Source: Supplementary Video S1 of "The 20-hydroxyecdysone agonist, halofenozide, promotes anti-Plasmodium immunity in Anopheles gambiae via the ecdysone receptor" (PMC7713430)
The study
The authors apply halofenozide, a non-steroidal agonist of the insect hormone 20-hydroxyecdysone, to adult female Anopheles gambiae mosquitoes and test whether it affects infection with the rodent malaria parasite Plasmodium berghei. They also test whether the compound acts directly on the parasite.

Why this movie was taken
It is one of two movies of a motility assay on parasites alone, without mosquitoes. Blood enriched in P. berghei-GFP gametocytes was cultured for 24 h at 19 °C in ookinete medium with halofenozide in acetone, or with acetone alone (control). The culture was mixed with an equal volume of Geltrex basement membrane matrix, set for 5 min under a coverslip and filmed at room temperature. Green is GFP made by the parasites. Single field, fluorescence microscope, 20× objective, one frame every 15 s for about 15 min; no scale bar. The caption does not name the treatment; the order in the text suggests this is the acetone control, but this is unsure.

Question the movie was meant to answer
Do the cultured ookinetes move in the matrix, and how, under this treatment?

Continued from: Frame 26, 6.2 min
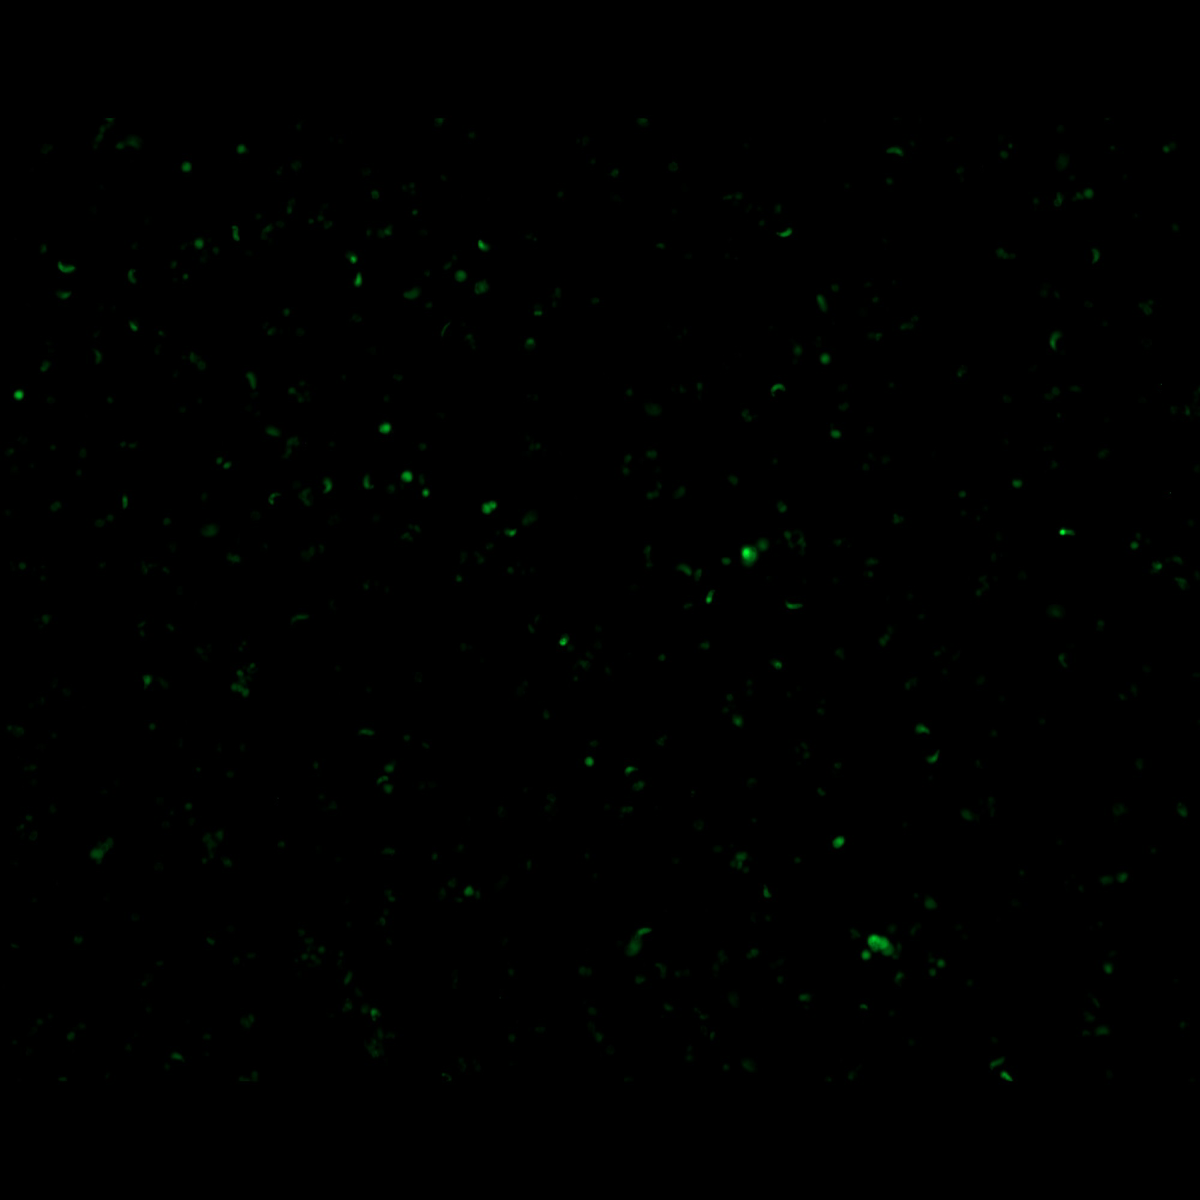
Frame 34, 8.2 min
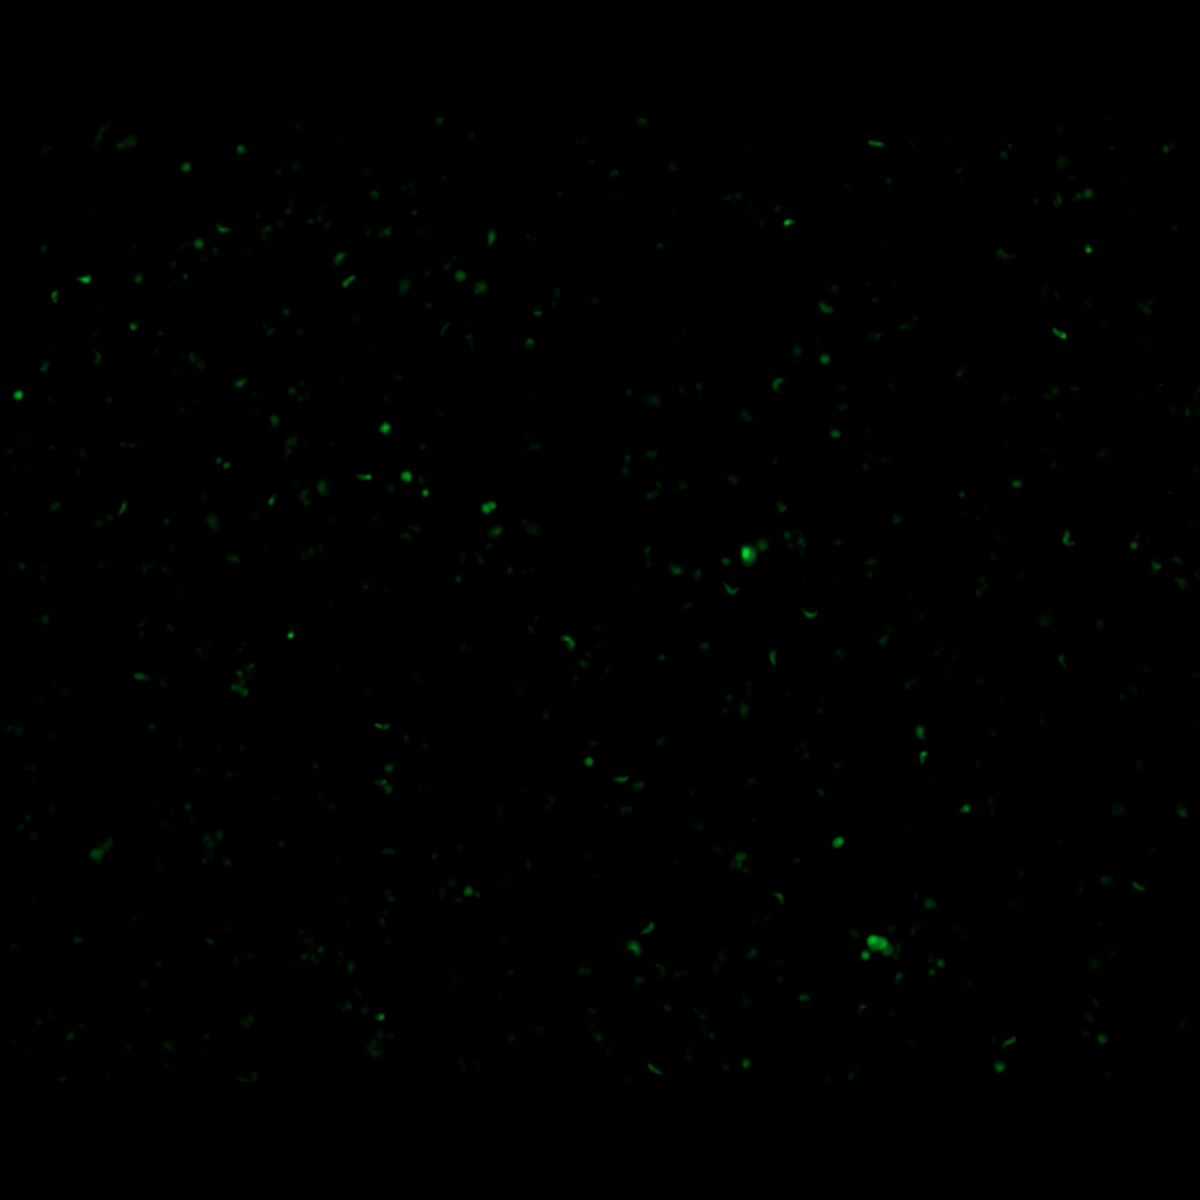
The ookinetes are still gliding halfway through the recording, and their speed has levelled off: a typical mover advances about a quarter of a body length per minute, much as in the interval before, so the early slowing has not run on to a stop. Around the bright central cell, one crescent approaches it and a second recedes on the opposite side. Each covers about one body length in two minutes, roughly 5–6 µm/min if an ookinete is 10 µm long, which is fast for this field. A third, receding beyond the approaching cell, keeps its direction but covers about half as much. Each parasite therefore holds a direction for minutes while rolling, as expected if its polarity and rearward adhesin traffic persist.

The crescent beside the bright round cells shortens to a spot near 7.5 min, then reopens at about a right angle to its former axis, almost in place. Its turning is therefore partly out of plane, as a tight helix would give.

Elsewhere, one dim crescent brightens, advances about a body length and ends as a spot, probably end-on. The point that began lengthening earlier is now a crescent. The slim crescent remains fixed.

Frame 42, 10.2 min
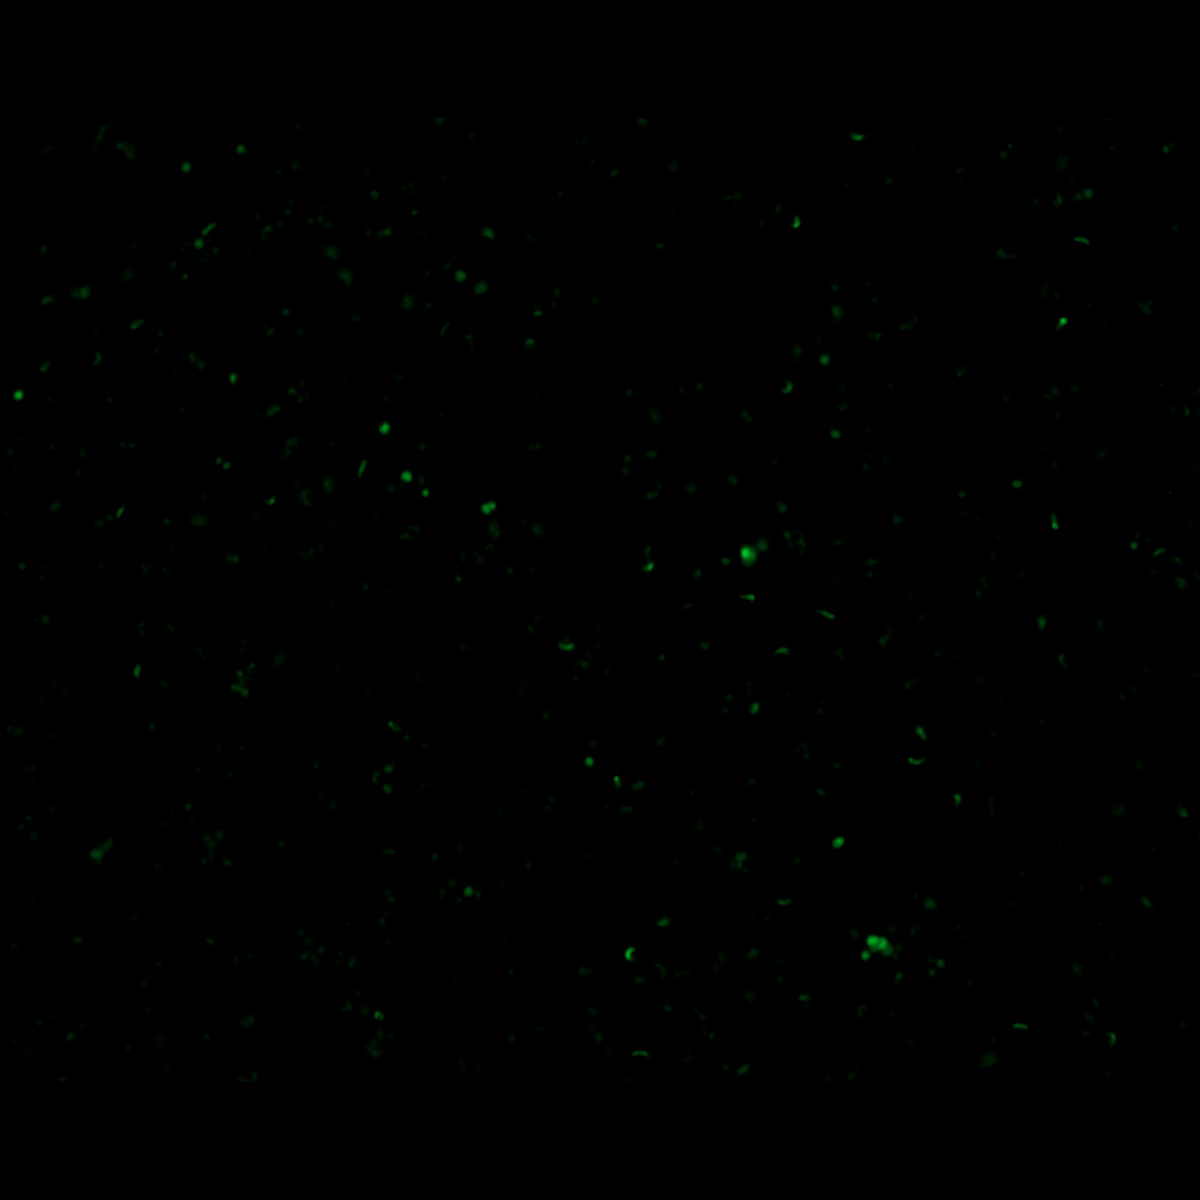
The ookinetes keep corkscrewing at about the same pace. The crescent receding from the bright central cell goes from cupped through straight to arched in about a minute, roughly half a turn, then straightens again. It advances only about a body length over the interval, so half a turn can carry a cell less than one body length. Its neighbour, earlier approaching the bright cell, slips past beneath it without attaching.

A thick, softly focused crescent low in the field shrinks to a rounded body near 9.2–9.8 min, then opens almost in place into a sharp bright crescent facing another way. It is probably the ookinete that turned end-on there at 1.2 min and then blurred: the blurred body drifted past a neighbouring crescent and came back toward focus. If so, that cell neither rounded up nor died, but spent several minutes turning above or below the focal plane. Conversely, a bright point fades by 9.0 min, leaving only a dim blur nearby later, as expected if an end-on ookinete glides along the viewing axis, though I cannot be sure the blur is the same cell.

One of two adjacent bright bodies opens into a crescent and swings by about a quarter turn, while the slim crescent remains fixed.

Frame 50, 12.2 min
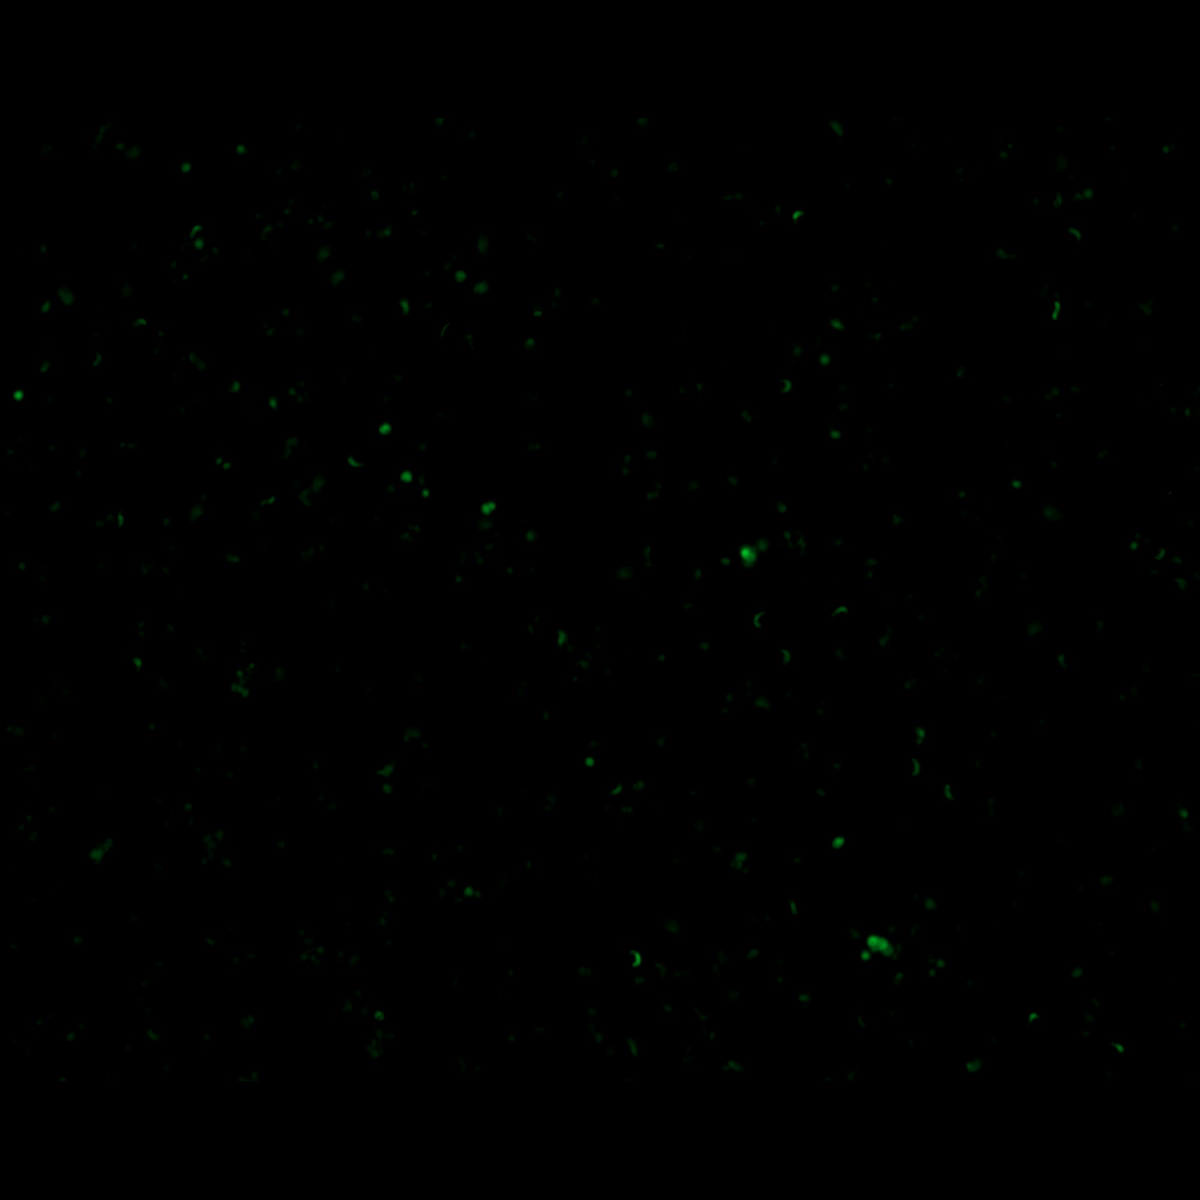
The ookinetes are still gliding at the pace they have kept since about 5 min, and their rolling looks periodic. The crescent receding from the bright central cell goes from straight to cupped by 11.0 min, then through straight to arched by 12.2 min. It was last cupped at 8.5 min, so one full roll takes about 2.5 min and carries it about one body length. In other work, wild-type P. berghei ookinetes in Matrigel loop once in about 1.6 min and advance about 13 µm per loop (PMC4286792), so this cell's corkscrew has a similar or slightly shorter pitch but turns more slowly; temperature or gel density could account for that.

Another crescent low in the field turns clockwise through half a circle, from facing one side through an arch to facing the other, yet hardly leaves its place. It stays curved and sharp throughout, which could mean circling along its own arc in one plane. The same cell had shrunk to a rounded body shortly before this turn, so a tight helix seen nearly down its axis is the likelier reading.

A third crescent stands end-on as a bright point from 11.0 to 11.5 min, then reopens roughly at right angles to its earlier axis. Several others blur as they move, leaving focus. The slim crescent stays fixed.

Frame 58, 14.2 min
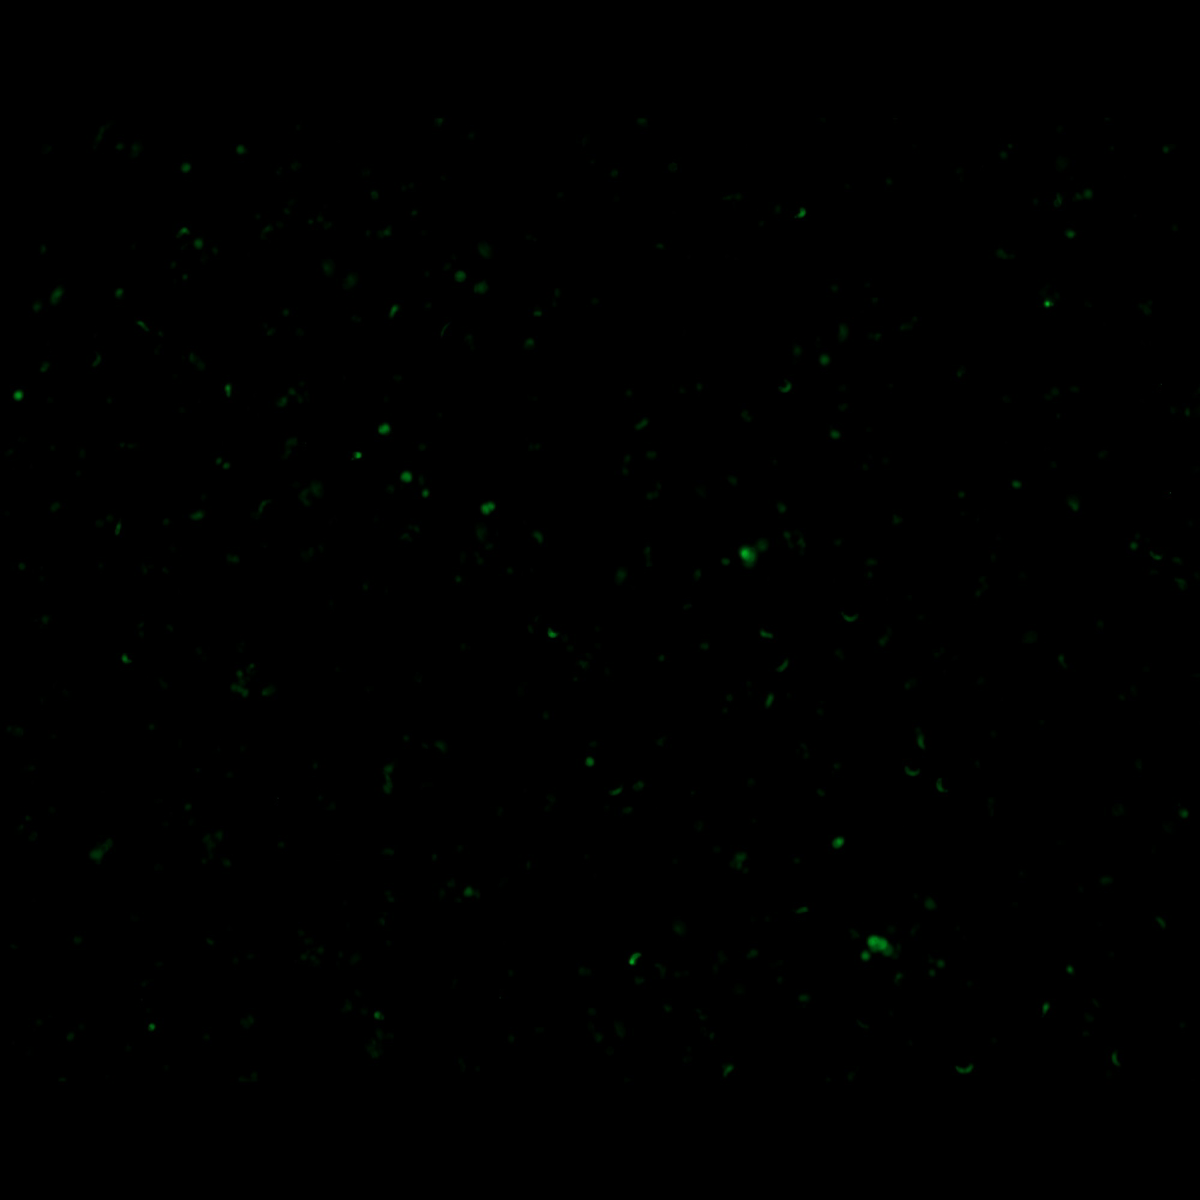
The ookinetes are still gliding and reorienting near the end of the recording, so 14 minutes at room temperature has not exhausted them, although a typical mover now advances only about a fifth of a body length per minute. Rolling is also slower in the clearest cell. The crescent receding from the bright central cell stays arched until 12.5 min, is nearly straight through 13.5 min and is cupped by 14.2 min. That half turn takes nearly two minutes, against about 1.5 for the one before and about one earlier still, and brings less than a body length of progress. Advance and roll thus slow together, as expected if one motor drives both, perhaps as gel resistance rises or the motor weakens.

The crescent low in the field that turned through half a circle shrinks to a brilliant point by 13.0 min and begins reopening by 14.0 min. Such tilting fits a tight helix in gel and makes confinement to glass unlikely.

Another crescent goes end-on at 13.0 min, then reopens across its former axis. A blurred body near the lower edge resolves into a crescent, as expected if it enters focus. The slim crescent and round cells remain fixed.

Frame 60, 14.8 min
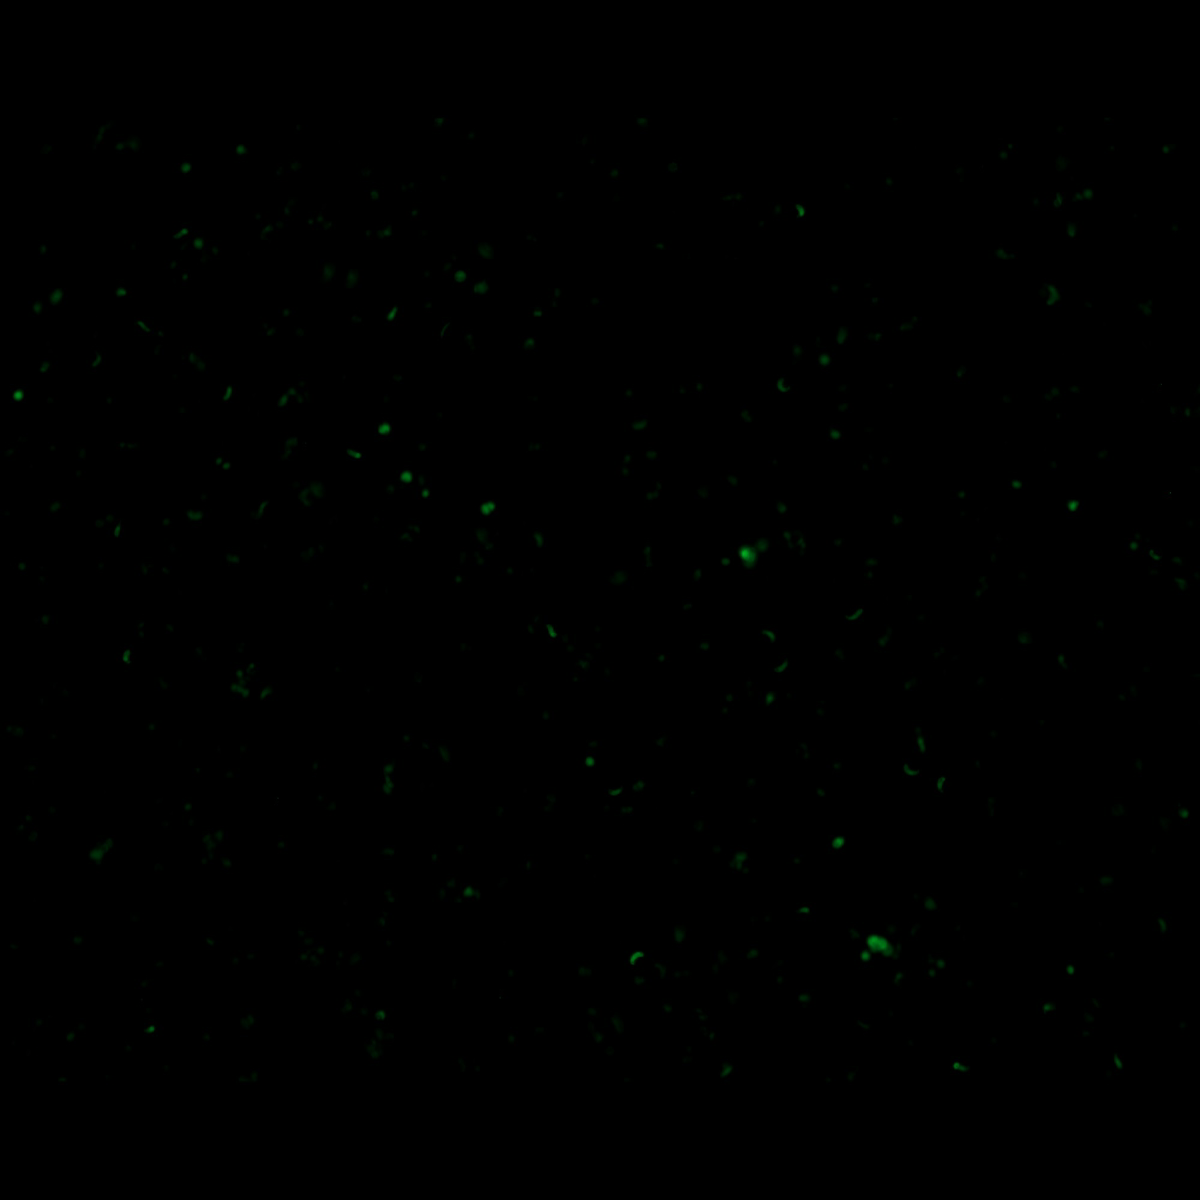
The ookinetes are still gliding and tilting at the end of the recording, so motor and adhesion last the full 15 minutes. The crescent low in the field that had shrunk to a brilliant point has now reopened as an arch, which confirms it was end-on rather than dying. A bright point in the upper part of the field likewise spreads into a broad, dimmer crescent within 30 s, as expected when GFP stacked along the viewing axis is laid out sideways. Conversely, a cupped crescent near the lower edge shortens toward a spot.

The crescent receding from the bright central cell begins to straighten and tilt as it advances about a third of a body length, close to its earlier pace. Another, higher up, swings its opening by about a quarter turn with little travel. The slim crescent and round cells stay put.

Many ookinetes under this treatment therefore move, mostly by corkscrewing, but only the companion movie can show whether halofenozide changes that.

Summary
Ookinetes have no flagellum. Other work shows that they glide when surface adhesins are pulled rearward by myosin A on actin beneath the membrane, with the matrix supplying grip. At 0 min the culture holds crescent ookinetes, round cells that are probably untransformed stages, and many small dim bodies. From 0.8 min about 60 parasites at a time move while the round cells and dim bodies stay put, so the movement belongs to the parasites and not to gel flow. Gliders roll as they advance, passing through cupped, straight and arched profiles, and their paths are wavy, as expected for a curved cell on a corkscrew path. Some shorten to a bright point and reopen (2.2–3.0 and 13.0–14.8 min), which fits tilting end-on. Two crescents leave the bright central cell in opposite directions, hold their courses and end about six body lengths from their starts, roughly 4 µm/min if an ookinete is 10 µm long. Movement lasts to 14.8 min, but a typical mover's net speed halves, from about 0.4 body length per minute in the first 3 min to about 0.2 at the end, with most of the drop before 5 min.

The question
Yes, many cultured ookinetes move in the matrix under this treatment. They glide mostly by corkscrewing, typically at about 4 µm/min net early and 2 µm/min later if an ookinete is 10 µm long, and some turn with little net travel. Wild-type P. berghei in Matrigel averaged 6.6 µm/min net over 10 min (PMC4286792). The movie answers this part clearly: the 0.0, 3.0, 6.2, 12.2 and 14.8 min frames show displaced crescents among fixed round cells, and the closely spaced frames show rolling (8.5–12.2 min). The fraction of ookinetes that moves and the true speeds are answered only partly, because cells leave focus, travel in depth is hidden and there is no scale bar. The companion movie shows more moving parasites with faster rolls (about 1.5 against 2.3 min early on) and a similar slowing. With one field each and uncertain labels, that cannot show whether halofenozide alters motility; labelled replicates with tracked speeds are needed.

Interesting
Ookinetes slow early, then nearly level off. Of 51 followed throughout, 42 travel less per minute in the last 3 min than in the first 3. Continued gel setting, cooling, light damage or fuel limits could do this; GFP in fixed bright cells fades by about 40%, so the light dose is not trivial. I am fairly confident of the slowing, not of its cause. Letting the gel set longer, and filming fresh fields late and at lower light, would separate these.

Rolls lengthen as advance slows: the clearest crescent takes about 2.5 min per roll at mid-movie and over 3 min at the end, for about a body length or slightly less. This suggests one drive powers both, with helix pitch set largely by cell shape, as proposed from a cytoskeletal mutant (PMC4286792). A few cells still turn almost in place, so slip or local gel stiffness may also matter. Confidence is moderate, since depth is hidden. Three-dimensional tracking at different matrix densities, and in adhesin mutants, would test it.

One slim crescent never moves although other ookinetes glide nearby. It could be dead, immature or non-adherent. I am confident that it is still, but one cell shows little. Viability dye and ookinete-stage markers would help.

